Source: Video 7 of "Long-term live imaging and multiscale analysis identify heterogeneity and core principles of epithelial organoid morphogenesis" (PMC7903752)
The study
The authors grow organoids from mouse pancreas and human bile duct tumour in gel inside thin foil cuvettes, film them for days by light sheet microscopy, and follow behaviour from single cells to whole cultures.

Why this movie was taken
It is a close-up of one mouse pancreas organoid, cropped from a whole culture in one cuvette and seeded as a small cell cluster in extracellular matrix. All cells carry the nuclear marker Rosa26-nTnG (grey), so only nuclei are visible, not cell outlines or matrix. It is a 3D rendering in a box with axes in µm; the software also did segmentation and tracking. In the speed colour code, green is slowest and red fastest. The final frame shows solid red objects, probably segmented nuclei; the caption does not explain them. Stacks were taken every 30 min; the caption says 20 h of imaging, but its timings are not consistent. No clock is visible in the first and last frames. The viewpoint and zoom differ between them, so apparent shifts or size changes may come from the camera.

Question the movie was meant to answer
What does a seeded cluster do over the first hours, in position and in the arrangement of its nuclei?

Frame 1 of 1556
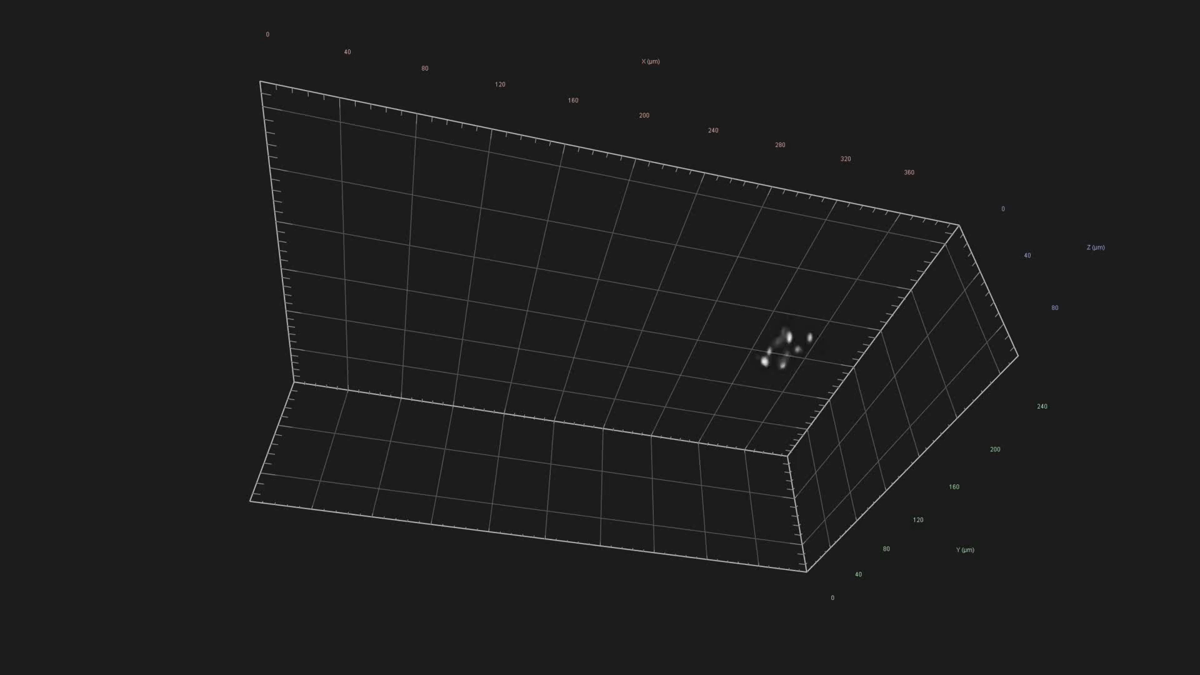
This mouse pancreas organoid is starting from a small group of epithelial cells embedded in extracellular matrix. In pancreatic organoid cultures generally, such cells hold together through cadherin junctions, grip the matrix through integrins, and polarise with their apical faces inward. They then secrete ions and water into a shared lumen while dividing, so a compact cluster becomes a hollow, single-layered sphere. Traction on the matrix can also move or rotate the whole group.

Here, Rosa26-nTnG marks every nucleus, so the experiment can follow how far the cluster travels and how its cells rearrange, but membranes, lumen and matrix contacts must be inferred.

At the start, the organoid is still a seed: roughly eight distinct nuclei lie within a few tens of micrometres, judged against the box scale, though some may be hidden behind others. The nuclei sit close enough to belong to neighbouring cells, yet they are irregularly spaced and do not outline a clear shell. The dark gaps between them could be cytoplasm or a small early lumen; a nuclear marker cannot separate these. The cluster lies toward one end of an otherwise nucleus-free volume, giving a starting position for any migration. One frame cannot show whether it is already moving.

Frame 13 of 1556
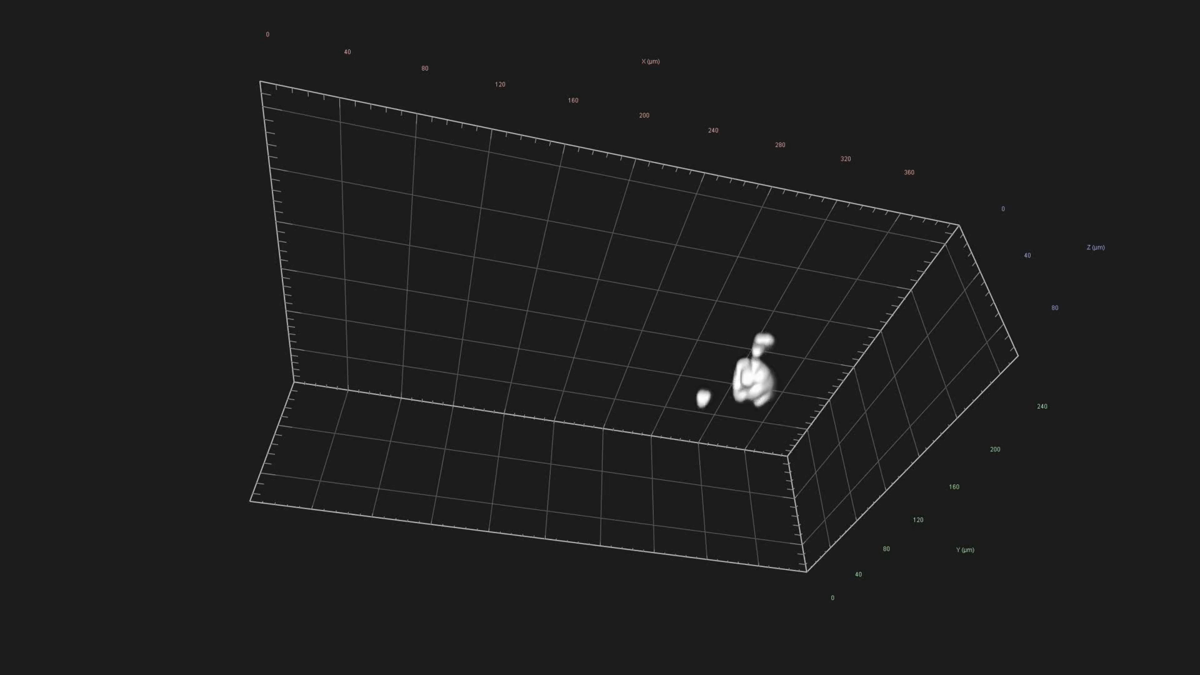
The cluster has compacted: most nuclei now press together in a rounded body with narrow grooves between them, where a looser, uneven group lay before. Cadherin adhesion and actomyosin tension, which drive compaction in other epithelial aggregates, probably pull the cells together. The first note's wide gaps and count of eight were probably partly due to that frame's dim signal, but the nuclei still rounded up after it brightened. No lumen is visible among them.

Not every cell joined the ball. A short stalk of about two nuclei stays attached, and a separate nucleus appears beside the cluster, first curved, then rounder, and moves farther away. It may belong to a migrating cell that left the group, or to a neighbour arriving from elsewhere; its origin is not resolved.

The body and stalk also shift together against a fixed box, by roughly 10–20 µm in projection. Traction on the matrix could move them, but because the single nucleus shifts in a similar direction, gel or sample drift may contribute.

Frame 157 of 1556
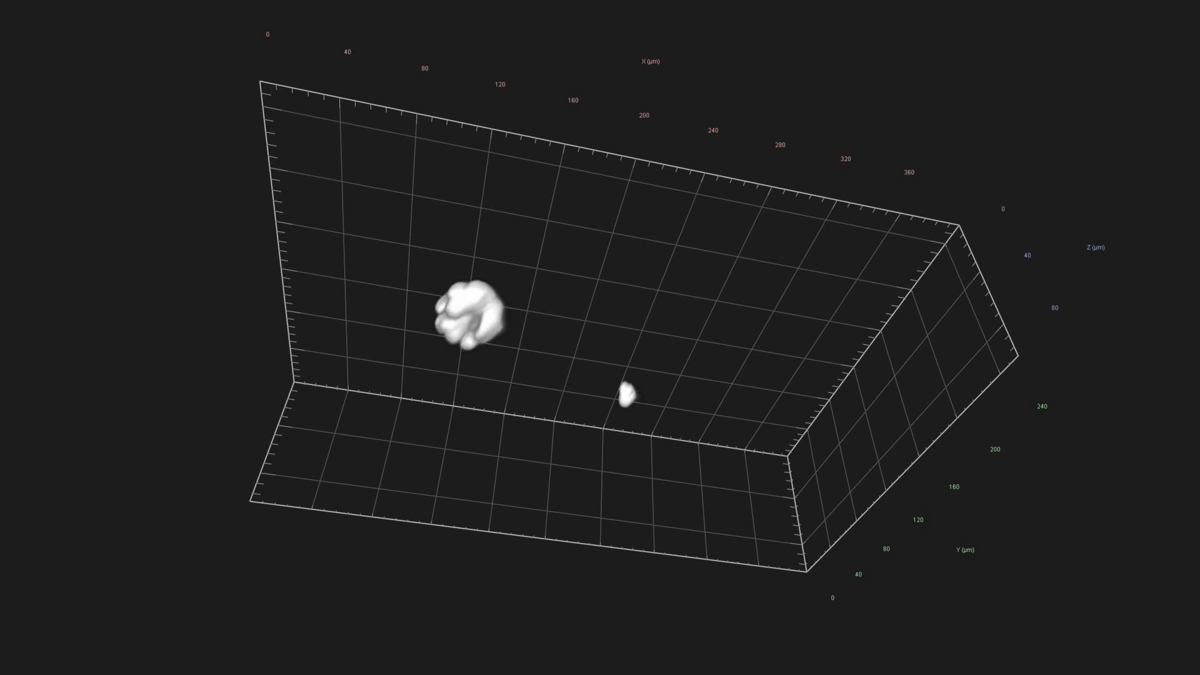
The cluster migrates as a group, then regathers into a ball. At its starting end it first takes in the separate nucleus beside it, then shifts and changes outline for some time. One nucleus protrudes, the body thins into a chain with a narrow front, travels roughly 200 µm in projection within the fixed box, and rounds up after its tip overshoots the final site by about 40 µm. The front cells probably pull on matrix through integrins while cadherin junctions drag the followers along, as pulling at the invasive front does in mammary cohorts in collagen (PMC4499882); actomyosin tension would then draw the chain back together. So the earlier compaction was reversible, not a settled step toward a sphere.

A crescent-shaped nucleus trails the stretched chain and is no longer separate once the ball forms, so its cell probably rejoined. Another nucleus separates from the body's tail as the run begins, follows for about 100 µm, then stops and barely moves while the group regathers, which makes whole-sample drift an unlikely main cause of the journey. A small third nucleus comes into view about 150 µm ahead and stays almost still. As the chain nears it shifts toward it, shrinks, and is lost beside the front.

The new ball looks larger than the old one. Recruited cells, divisions or looser packing could explain this, as could perspective. Its curved groove may mark cytoplasm or an early lumen, but nuclei alone cannot show which.

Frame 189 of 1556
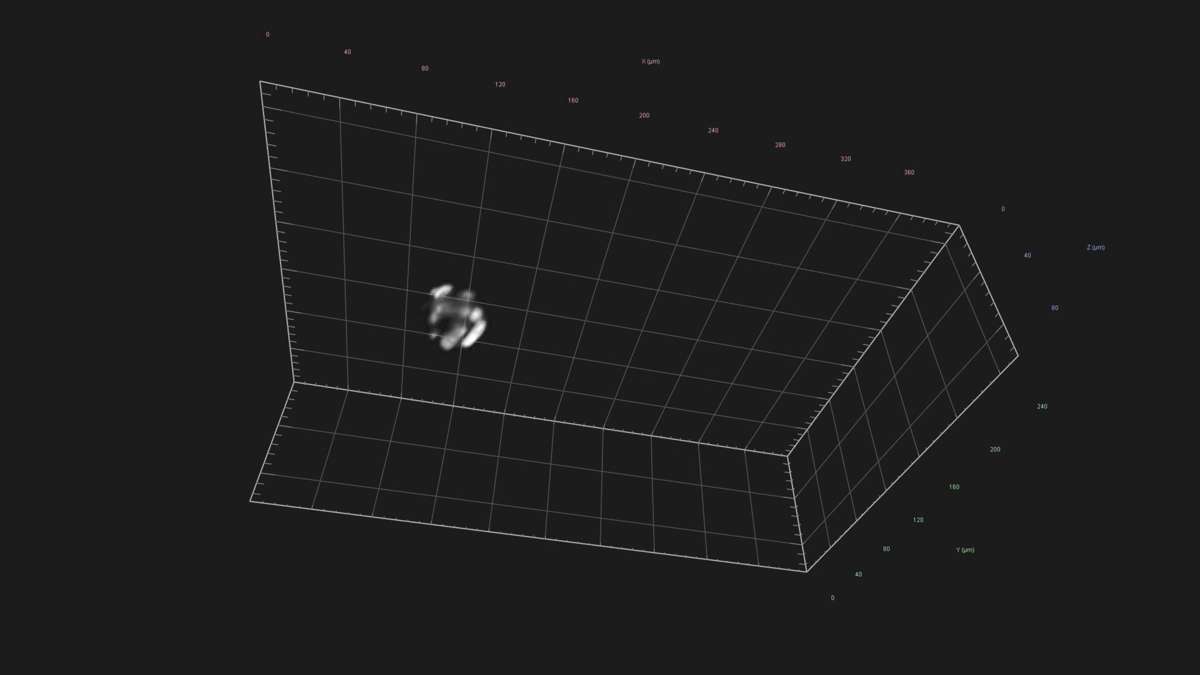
The organoid has stopped travelling and its cells now reorganise in place: the ball keeps roughly its position and width while the pattern of nuclei and grooves changes repeatedly. The cells are probably exchanging neighbours or turning together within the ball, as most non-migrating chicken gut organoids rotate in Matrigel (PMC6514079), but unmarked nuclei cannot be followed well enough to choose.

Late in the interval the nuclei first border an open groove, then form a C, and finally a broken ring around a dark centre. This is the best hint so far of a shell around an early lumen, which cells would open by polarising and secreting fluid inward. It remains tentative, because the nuclear signal drops sharply at the same time and may simply hide dimmer nuclei in the middle.

The lone nucleus barely moves but shrinks steadily, losing about a quarter of its projected area while the ball is still full-sized, and then is no longer visible. The organoid's fade can explain its final loss, but not well the start of its shrinkage. Its nucleus may be condensing or turning, or its cell may be failing; the nuclear marker cannot say which.

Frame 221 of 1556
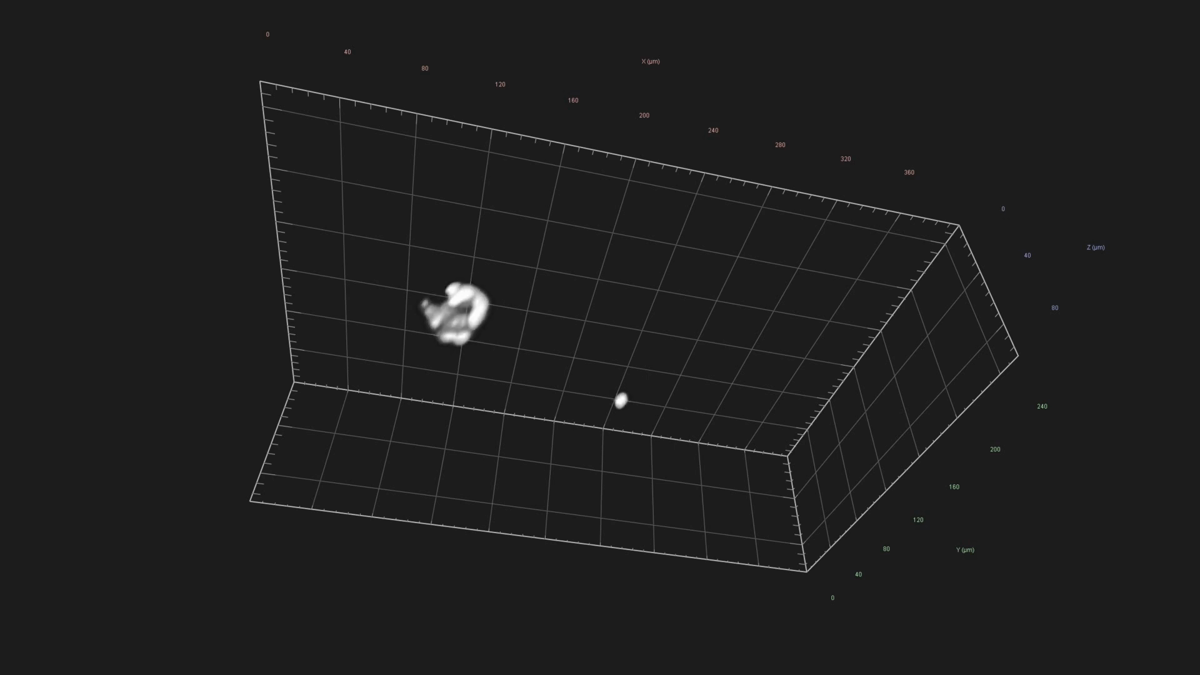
The organoid survives and probably grows into a fuller epithelial ball, but this stretch is not continuous forward time. After the signal vanishes completely, the nuclei return bright in a rounded body about 20–25% wider than the bright ball before the fade, or nearly twice its volume if both are spheres. The blank was therefore a display or acquisition gap, not cell death, and brightness alone does not explain the gain. That body shows well over a dozen nuclei packed across its near surface, first around a small dark gap, then without it. Division could have added cells and fluid could have inflated a lumen, but no mitosis is resolved. So large a gain probably took longer than one 30-min step, so the gap may hide time.

The exact broken ring seen before then reappears, followed by a C-shaped arrangement and the lone nucleus. Cells would hardly retrace their positions so precisely, so playback has probably been rewound; this is not organoid shrinkage or a returning cell.

The lone nucleus is missing even when the ball is bright, so dim signal is not enough to explain its absence: its cell may have left, joined or died. A lumen remains unproven.

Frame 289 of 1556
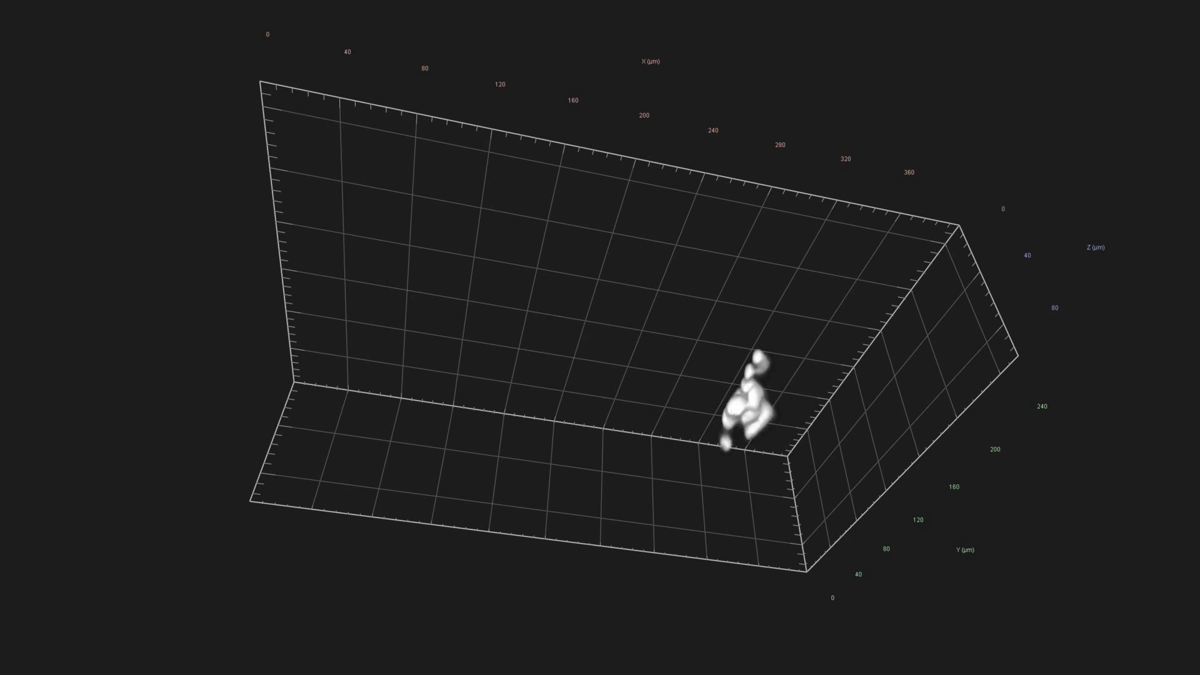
The organoid is not migrating back. Playback is still probably running backward, since the ball stretches into the earlier chain, returns to its starting end and regains a stalk like the one seen near the start. This interval therefore shows no new growth, lumen collapse or dispersal, but it replays the migration and clarifies who did what.

Read in biological order, a stalked cluster rounds up, and a small nucleus then comes into view well ahead of it. That nucleus stays nearly still until the chain's narrow tip is close, then shifts a few tens of micrometres toward the chain, shrinks to a speck beside the tip and is gone. Front cells pulling on the shared matrix could drag it in. Its cell may have joined, but the shrinkage equally fits death or slipping out of the cropped volume. No nucleus is seen travelling out to that place, so a neighbour entering the view is more likely than a scout.

Two nuclei lag behind. The one just behind the chain, crescent-shaped for a time, merges with the group as the ball forms. The other, already apart at the body's tail before the chain formed, follows for about 100 µm and then stays behind as the lone nucleus, so its cell probably lost contact with the group.

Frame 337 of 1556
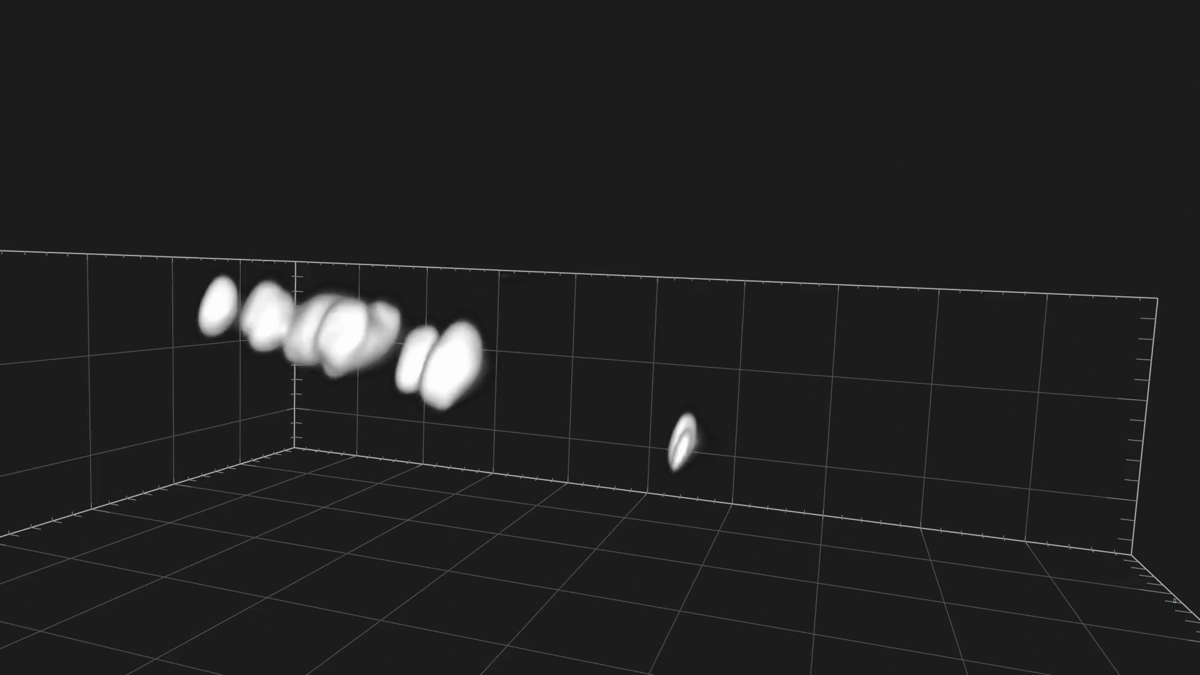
The organoid migrates again because playback has probably turned forward: the stalked cluster rounds up, then sets out toward the separate nucleus ahead, now seen from a changing viewpoint. This repeats the earlier journey rather than showing a second one, but the side view shows how it begins.

Movement starts at the front. One nucleus protrudes from the body facing the nucleus ahead, a short file forms behind it while most cells remain packed, and then the whole body thins into a chain of nuclei. That order fits leader cells pulling on matrix while followers are drawn out through cadherin junctions, although force and adhesion are not visible. Dark gaps along the chain may be bridged by unmarked cytoplasm.

The nucleus ahead does not visibly join the tip. As the chain draws level it shrinks, briefly looks like two small pieces to one side of the file, and is then gone. Its cell may have died, left the cropped volume or joined unseen. The rear nucleus falls many nuclear widths behind and looks slender, which supports its cell losing attachment; squeezing, stretching or viewing it edge-on could explain the shape.

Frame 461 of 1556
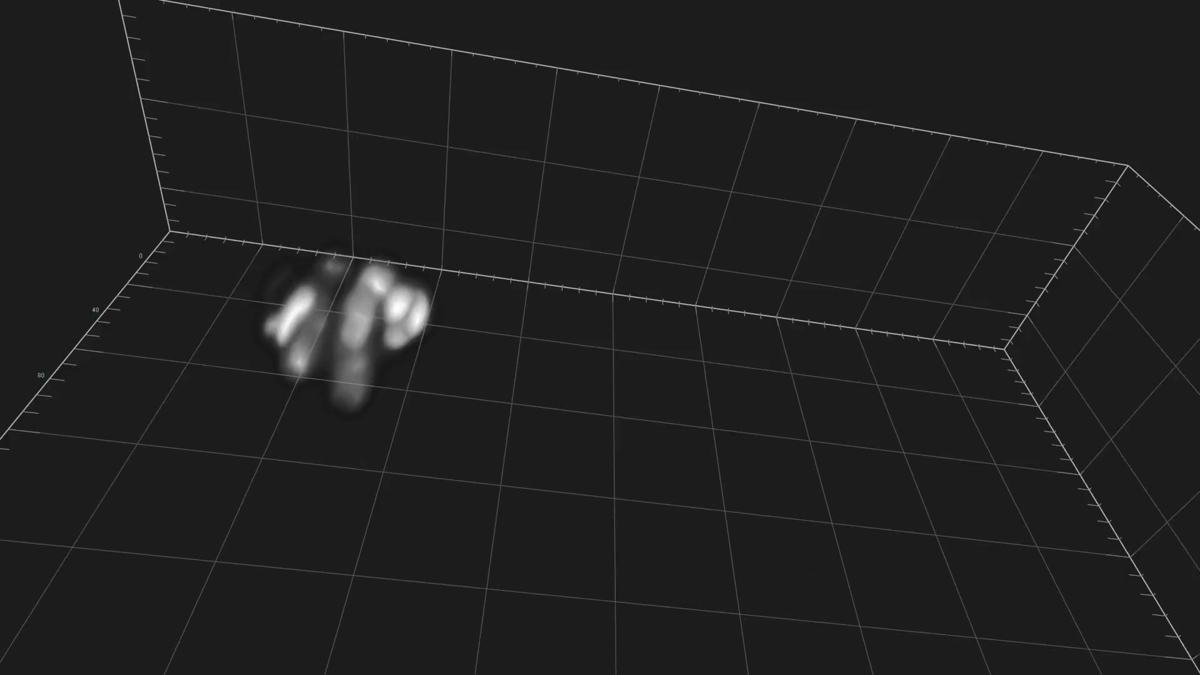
The migrating chain pulls itself back into a ball in this second forward pass: its gaps close, it becomes a lumpy body, then rounds up at the far end of the box. Actomyosin tension acting through cadherin junctions probably gathers the followers after the front cells stop. Midway the body is cut flat at the box's upper face, so some nuclei may lie outside the cropped volume. The ball's apparent enlargement, which I partly credited to division or recruitment, may therefore include cells re-entering it.

Once rounded, the organoid barely travels, yet its grooves keep rearranging, consistent with rotation or neighbour exchange. The lone nucleus stays far behind and becomes rounder, then slimmer again, so its cell changes shape or turns without rejoining.

At the end the viewpoint swings and the ball dims over several steps in place, until its nuclei look separated; the lone nucleus shrinks and goes just before the last view. This is the late faint stage of the first pass seen from another side, so the gaps reflect weak signal and do not show dispersal or a lumen.

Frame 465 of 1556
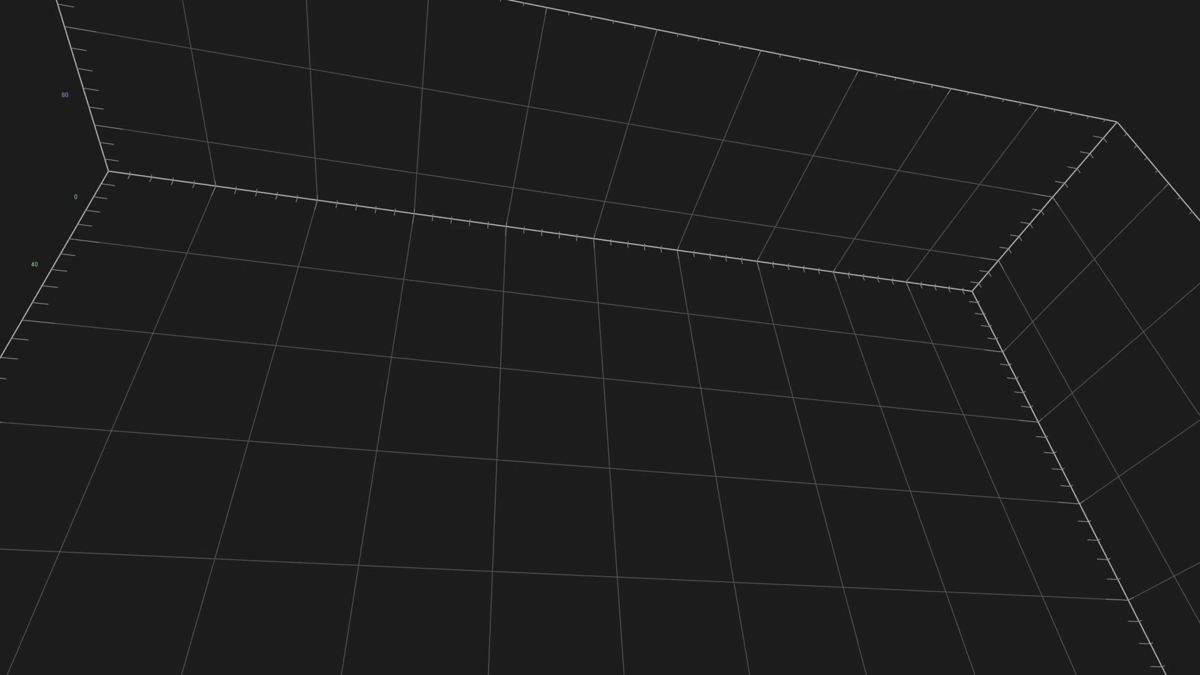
The organoid does not visibly change its biology here; its nuclei pass from dim to undetectable. All of them are lost together, and then none can be seen even after brightening, although the part of the box they occupied stays in view. This is the last step of a fade that had already been under way over several stages, with the ball holding its place. Dying cells would be expected to condense and fragment their nuclei one by one, and departing cells would leave tracks, so a loss of signal is more likely and the cells are presumably still there.

The gradual dimming alone would fit bleaching of the nTnG reporter. However, the first pass faded in the same way, went blank and then showed a bright, fuller ball, which bleached nuclei would not do. A temporary change in illumination, focus or exposure during recording explains both better. The blank says nothing about migration, division or a lumen.

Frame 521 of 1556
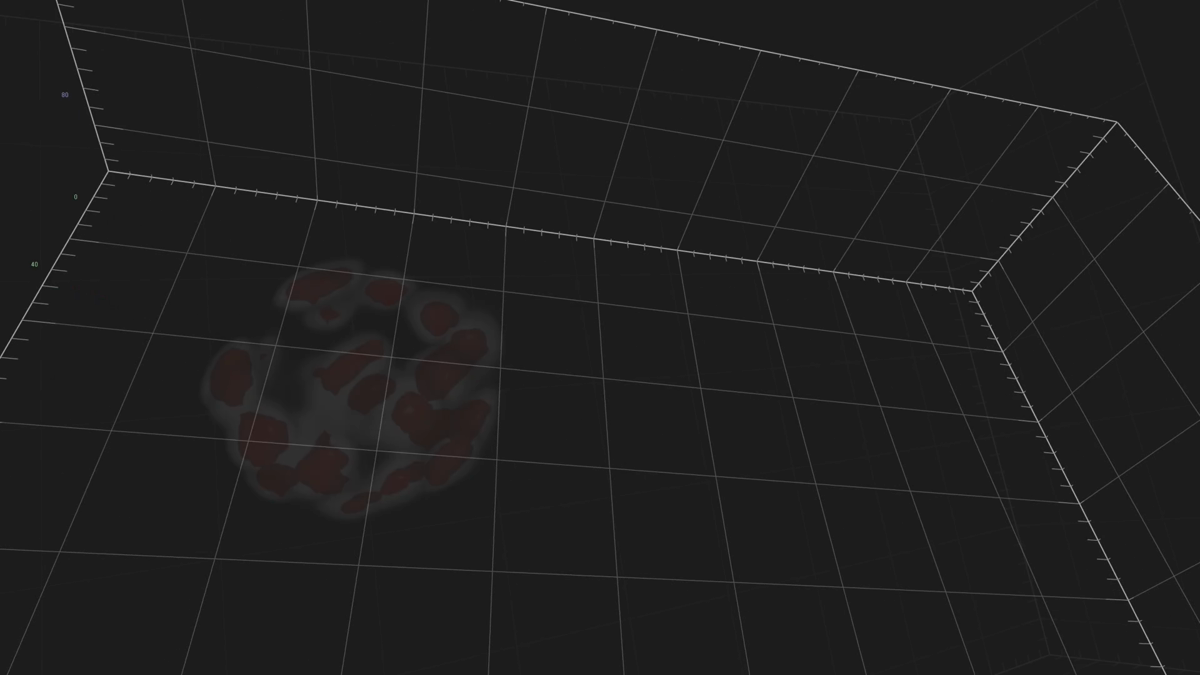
The organoid is intact and now reads as a rounded group of roughly 15 or more nuclei, so the blank did not mark cell loss. All nuclei fade in together while a second box appears over the old one, which makes an edited transition between views more likely than an acquisition gap. Position and size therefore cannot be compared across it, and the return is not growth or movement.

Solid objects inside the nTnG signal are probably segmented nuclei. Many lie along the rim, several elongated along it, with dark pockets just inside. This fits cells arranging into a shell around an early lumen. However, other nuclei lie across the middle, and in this see-through view they could belong to the near or far wall or fill the interior, so a lumen remains unproven.

The count exceeds the seed's eight, consistent with division or recruitment, although touching nuclei may be merged or one nucleus split. The objects' uniform colour probably does not report speed.

